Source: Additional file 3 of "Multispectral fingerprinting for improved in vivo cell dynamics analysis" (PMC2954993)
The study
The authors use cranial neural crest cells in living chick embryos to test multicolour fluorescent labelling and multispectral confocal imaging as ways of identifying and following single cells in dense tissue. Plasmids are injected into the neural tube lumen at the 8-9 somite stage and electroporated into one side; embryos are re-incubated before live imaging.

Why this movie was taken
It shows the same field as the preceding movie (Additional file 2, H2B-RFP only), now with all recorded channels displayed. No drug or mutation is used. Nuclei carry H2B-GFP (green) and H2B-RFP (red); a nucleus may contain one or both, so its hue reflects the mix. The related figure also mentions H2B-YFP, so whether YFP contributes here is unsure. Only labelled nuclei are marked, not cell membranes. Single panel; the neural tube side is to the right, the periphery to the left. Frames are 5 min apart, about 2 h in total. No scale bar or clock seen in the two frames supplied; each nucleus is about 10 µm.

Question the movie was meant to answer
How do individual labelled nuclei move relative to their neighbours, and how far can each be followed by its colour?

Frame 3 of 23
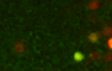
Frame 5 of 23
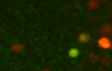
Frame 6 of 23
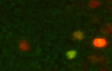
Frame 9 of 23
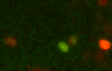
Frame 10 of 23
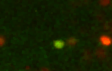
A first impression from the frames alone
One nucleus folds into a thin, waisted bend exactly when its cell changes from advance to retreat, and recovers within five minutes. Seen: the nucleus is a plump oval at frame 7, a bent rod with a narrowed waist and two swollen ends at frame 8, and one compact nucleus at frame 9. Net movement is outward before the bend and tubeward after it. Inference: the cell may have been pulled from both ends while front and rear competed, or drawn back through a constriction. The timing at the turnaround links nuclear shape to repolarisation rather than merely to speed. Its projected width shrinks more than its length grows, so it may also have tilted or spread in depth. Movement during a slow z-stack could smear or bend the image, and this is one frame.

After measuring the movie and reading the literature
One crest nucleus bends for one frame
In a live chick embryo one brightly labelled crest-cell nucleus appears as a thin curved bean in a single frame and is compact again five minutes later, but two other nuclei turn back without bending and neighbours share its movement, so nothing here shows that bending marks a cell's reversal.

The claim that bending marks repolarisation is not supported. In this recording 1 of 3 tracked reversals coincides with a bent nucleus. The left nucleus and the yellow nucleus turn without bending, and a dimmed copy of the bent nucleus is still detected as bent. The decisive tests, original slices and faster imaging with membranes and matrix, cannot be run.

What is seen is one nucleus in one frame of 23. In frame 8 it lengthens from 12.8 to 17.2 px, its largest width falls from 8.2 to 6.4 px and its solidity to 0.886, before it is compact again in frame 9. Red is clipped, but the unsaturated green signal has the same curve and an unchanged total between frames 7 and 8, though that total varies elsewhere along the track. The companion red movie shows the bend, but it is the same recording.

The waist is uncertain. Red width shows no narrowing. Green shows a dip of about three times background scatter against its flanks, but its position was picked after the fact and the flanks are uneven.

The timing is looser than stated. The outward step ended at frame 6, the nucleus paused, and the bend falls in its first tubeward step. Two neighbours move tubeward over the same frames, while a third label is nearly static, so local tissue movement may contribute but a stage shift does not explain it.

Real brief deformation remains likeliest, at about 65%. Motion during a sparse stack is the main rival. Few-slice simulations approach the length, area and width, but need a larger displacement than measured and do not produce the concave outline; 0 of 720 met all criteria. Curved paths were not simulated, so this is not excluded. Nearly all of the bent outline lies within those of frames 7 and 9, which fits either account. Two overlapping nuclei, tilt or mitosis are less likely.

Mechanism is untested: no gap, pulling force or polarity change can be seen with nuclear labels alone.

All five figures, both supplementary figures and both other movies were opened; apart from the companion movie none shows this event, and the passages read do not mention it. The closest opened paper reports repeated deformation and recovery in zebrafish trunk crest nuclei, with cranial ones round. What is left is one possible chick cranial example of a known kind.

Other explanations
1. Motion during a slow or sparse z-stack (about 18%). For: shape spans the frame 7 and 9 positions; live stacks had fewer sections and a pinhole of about 5 Airy units. Simulated 2-5-slice stacks come near in length, area and width (17.0 px, 90 px, 7.2 px). Against: that needs a displacement of (10,6) px, larger than the measured frame 7 to 9 shift of about (5,2.6), and solidity stays at 0.95; 0 of 720 simulations met all criteria. Dense stacks kept widths of 8.1-8.9 px. Paths were straight; a curved path was not simulated. Other nuclei in frame 8 are not bent.
2. Two nuclei overlapping in depth (about 8%). For: uneven green along the spine with a possible dip. Against: they would have to merge into a smooth oval again in frames 9-12.
3. Metaphase plate edge-on (about 4%). For: a crest metaphase bar is shown in the supplement. Against: longer than the interphase nucleus, curved, green no brighter, no daughters seen before it nears the image edge.
4. Tilt of a flat nucleus (about 5%). Against: does not by itself give a concave outline.
5. Saturation or display scaling as sole cause: rejected, as unsaturated green shows the bend.

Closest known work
Nearest: PMC13661264 (opened at selected passages): live zebrafish neural crest nuclei deform and recover repeatedly under trunk tissue confinement; cranial nuclei stay circular. Same: transient crest nuclear deformation in vivo. Differs: fish, trunk. Left as new: one possible chick cranial example, with no demonstrated link to reversal.
PMC6627020 (opened at selected passages): tumour nuclei deform in pores, then recoil with a burst of speed. Differs: cultured cells, forward passage.
Search openings only: PMC11338266 (deformation in hydrogel channels) and PMC7153896 (reversal and repolarisation on microlanes).

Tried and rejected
Saturation or display artefact as sole cause (rejected: unsaturated green; Additional file 2 adds an independent rendering, not independent data). Whole-field jolt (disfavoured: estimated shifts are 0.5-0.6 px at frames 7-8, and other nuclei are round). Z-stack smear (disfavoured, not excluded). Waist (red width negative, green dip suggestive). Bend at every reversal (rejected: left and yellow nuclei). Missed bends in dim nuclei (control passes at left-nucleus brightness; the yellow nucleus is somewhat dimmer, so the control is less direct there). Tracking of 'low58' jumped between objects and was discarded. Nine literature searches (33 are the eight used; no ninth was run, correcting my first draft) gave no paper linking crest nuclear bending to reversal.

